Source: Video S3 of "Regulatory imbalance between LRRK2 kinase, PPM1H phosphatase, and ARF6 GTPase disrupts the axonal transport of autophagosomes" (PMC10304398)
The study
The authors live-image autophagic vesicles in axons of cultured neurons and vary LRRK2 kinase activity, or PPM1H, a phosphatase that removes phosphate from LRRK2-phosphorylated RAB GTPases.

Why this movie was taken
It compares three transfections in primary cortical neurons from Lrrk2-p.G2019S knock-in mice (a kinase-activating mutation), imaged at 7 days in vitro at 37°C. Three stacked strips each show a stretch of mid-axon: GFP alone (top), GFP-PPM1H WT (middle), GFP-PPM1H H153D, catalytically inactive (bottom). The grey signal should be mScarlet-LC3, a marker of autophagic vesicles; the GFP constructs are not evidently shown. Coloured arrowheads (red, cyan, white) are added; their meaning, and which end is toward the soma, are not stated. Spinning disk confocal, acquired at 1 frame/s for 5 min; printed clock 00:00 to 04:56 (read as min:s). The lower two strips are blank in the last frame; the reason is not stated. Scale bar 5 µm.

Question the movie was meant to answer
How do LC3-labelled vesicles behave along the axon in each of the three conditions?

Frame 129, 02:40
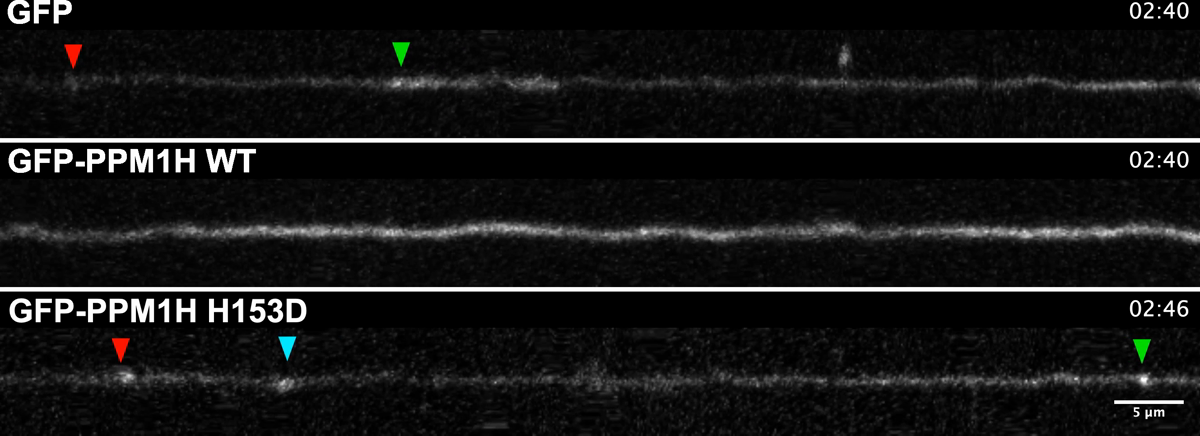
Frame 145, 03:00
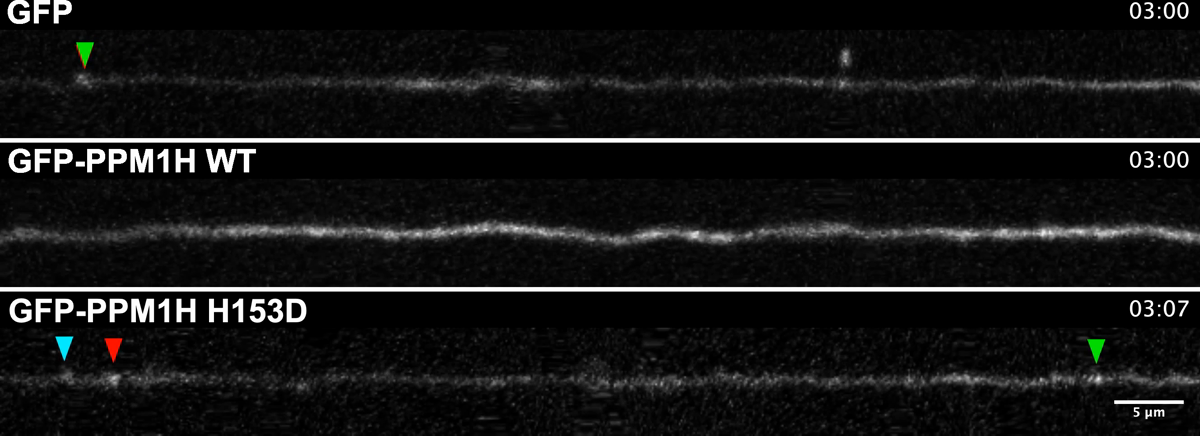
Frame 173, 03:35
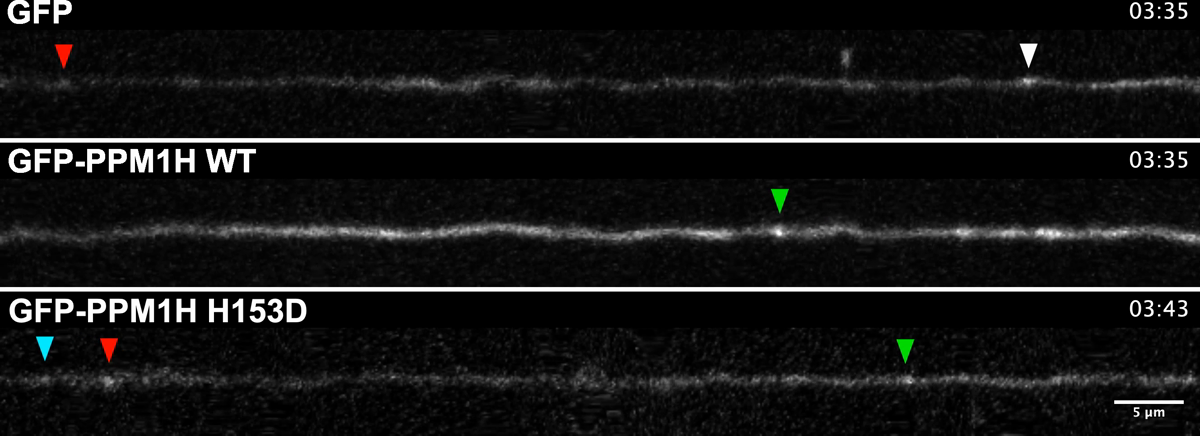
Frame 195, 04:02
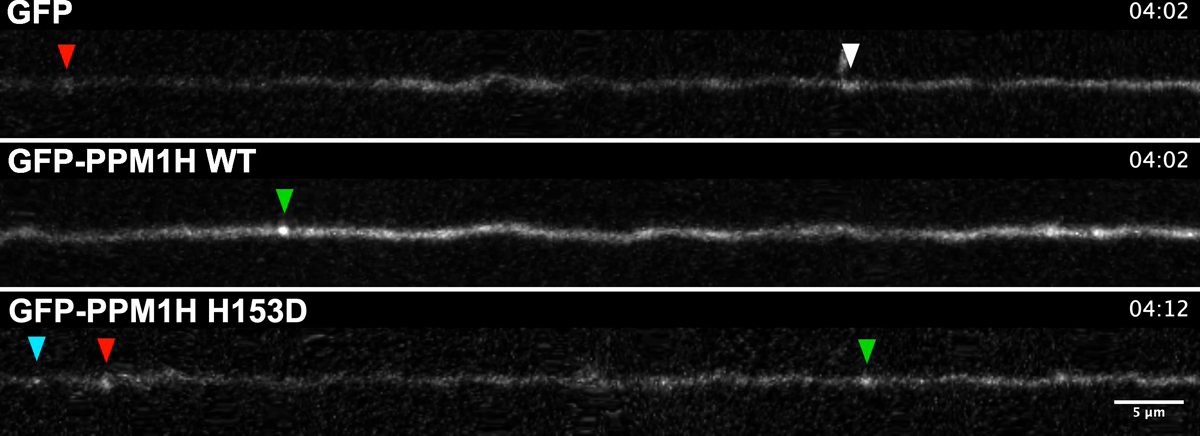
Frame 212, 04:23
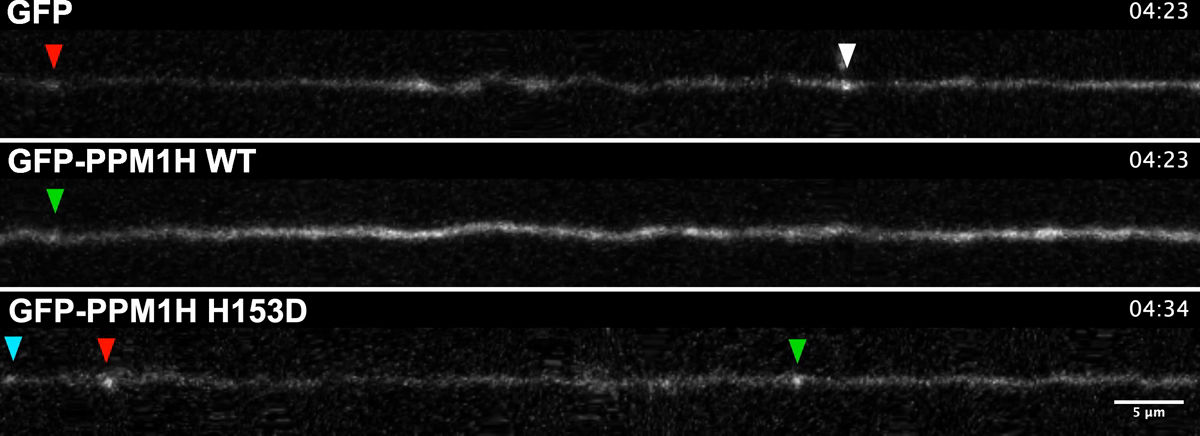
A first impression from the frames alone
Two GFP-axon vesicles on long runs halt at the same spot over 2 min apart. The bright vesicle interrupts its longest run for about 7 s from 02:25, and a different vesicle halts for about 4 s from 04:48. Both holds lie within roughly half a micrometre of each other, at the edge of a persistently LC3-bright stretch of axon, while the side projection stays put and so serves as a fiducial. The vesicle that starts the movie parked for 30 s sits near the opposite edge of this stretch. The stretch may be a varicosity, a bouton or a bend with reorganised microtubules. This is a stronger case for a local obstacle than the side projection, and the earlier notes did not connect the two stops.

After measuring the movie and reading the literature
Two axonal vesicles slow at one spot
In one nerve-cell axon, two autophagy vesicles that came through about two and a half minutes apart slowed within half a micrometre of the same place, but vesicles here pause so often that chance explains this about as well as a local feature of the axon.

Autophagic vesicles in axons run toward the cell body with interruptions; the source paper attributes extra interruptions in LRRK2-mutant neurons to opposing motors on the vesicle. The first reader saw two vesicles in one axon halt at one place and proposed a local obstacle.

Said first: no marker here can show an obstacle, no axon is imaged twice, and the simplest count is against a special meaning. The two vesicles pause so often that at least one coincidence within half a micrometre is expected 92% of the time.

The observation itself holds, for 2 of 2 vesicles crossing this patch in 1 axon. With arrowheads excluded, the bright vesicle slows between 546 and 509 px for about 11 s, most tightly at 523 px; the later one slows at 521-530 px for about 4 s. Medians differ by 0.3 µm, while the patch and side projection hardly move. The later vesicle almost vanishes into the patch for three frames, but the positions around them still require the slowdown. None of 36 synthetic constant-speed spots showed a false pause. The stops lie on the peak and soma-side flank of one bright patch rather than its edge, and the first is a creep.

One result goes beyond the single pair. Over the 24 µm on the soma side, the two speed profiles match (r=0.80), and the match survives correction for choosing that window (p=0.020-0.028). It fails with a longer window (p=0.33), over the whole shared path (r=0.37, p=0.06-0.12), and in the distal part (r=-0.24). The bright vesicle also paused where the cyan one had been parked, but that comparison is fragile (p=0.04 or 0.27).

Looking elsewhere weakens it further. The other two strips give 0 of 2 pairs. In three other movies, 1 of 5 pairs is nominally similar over the whole path, with r only 0.08, and 2 of 4 by the window scan, uncorrected. The proposed rule, pauses at edges of LC3-bright stretches, is supported in 0 of 7 tracks.

The paper plots this axon in Figure S3D: the first stop is a notch, the second falls after the trace ends. I found no analysis of pause position. The nearest opened paper shows LC3b amphisomes stopping preferentially at active boutons; synaptic vesicle precursors pause repeatedly at microtubule ends. What remains new is at most one unlabelled example in a mutant axon.

I put a fixed axonal feature and chance at about 45% each. The decisive test is pause position across the deposited recordings, then synaptic and microtubule markers.

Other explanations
1) Chance coincidence of frequent pauses, about 45%. For: A has 14 and B 8 stops of at least 3 frames in the overlap; 4 of 8 B stops lie within 0.5 µm of an A stop, 2.3 expected, p=0.15; stops of at least 4 frames, 1 of 5, p=0.55; whole-path speed match p=0.06-0.12. Against: window-corrected p=0.02-0.035 for 200-330 px windows.
2) Tracking drawn to the static patch or to arrowheads, about 3%. Against: injection control; stops elsewhere lie on dim axon.
3) Apparent slowing from axon tilt in z, about 5%. A several-fold slowing over about 3 µm would need a climb of many micrometres and loss of focus (inference); z was not imaged.
4) Vesicle-bound motor imbalance from hyperactive LRRK2, the paper's model. It explains frequent pausing, not shared position, and is compatible with either of the first two; it is not tested here.

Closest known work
Nearest opened: PMC6884526 (passages). Retrograde SIPA1L2/LC3b amphisomes stop preferentially at active presynaptic boutons in rat hippocampal axons. Same: LC3 vesicles pausing at fixed axonal sites. Differs: boutons labelled, no LRRK2. Left as new: only a possible example in a Lrrk2-G2019S cortical axon, with no bouton label.
PMC7873188 (opened): C. elegans synaptic vesicle precursors pause repeatedly at the same kymograph positions, assigned to microtubule ends; about 73% of retrograde vesicles pass without pausing. Same: shared sites with incomplete penetrance. Differs: cargo, organism, at least 10 traverses and 5 pauses required per site, which this movie does not approach.
PMC9718525 (passages): NPY-tagged vesicles slow and pause at synapses in mouse cortex in vivo. Differs: cargo, synapse marker.
PMC6333918 (not opened; abstract): Rab7a late endosomes often pause on mitochondria.

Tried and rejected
First tracker including arrowhead rows: locked on to arrowheads for B, discarded.
Stop coincidence, stops of at least 3 frames: circular p=0.15 at 0.5 µm, 0.047 at 1 µm, 0.014 at 1.5 µm; at least 4 frames: 0.55, 0.81, 0.45. Tolerance-dependent, not relied on.
Dwell correlation A-B: px 512-1150 without B's last positions r=0.17, p=0.18; px 480-1150 with them r=0.37, p=0.006. Transit correlation px 500-1130 r=0.37: circular p=0.048, block permutation 0.11, repeat 0.12, or 0.064 shuffling A instead.
A-C: dwell r=0.70, p=0.016; transit r=0.40, p=0.04 or 0.27.
WT pair: r=0.06, p=0.34, r=0.25, p=0.55, scan 0.50. H153D pair: r=0.15, p=0.23, r=0.12, p=0.30, scan 0.08.
Other movies: file 3 pairs r=0.08 p=0.023 (scan 0.026), r=0.36 p=0.55 (scan 0.53), r=0.17 p=1.0; file 2 r=0.14 p=1.0 (scan 1.0); file 5 r=0.12 p=0.18 (scan 0.045). Fast tracks give few blocks to shuffle, so this null is weak there. No correction across pairs.
Dwell vs LC3 enrichment or edges: 0 of 7 tracks significant.
First file-7 kymograph was on the wrong row and was redone.

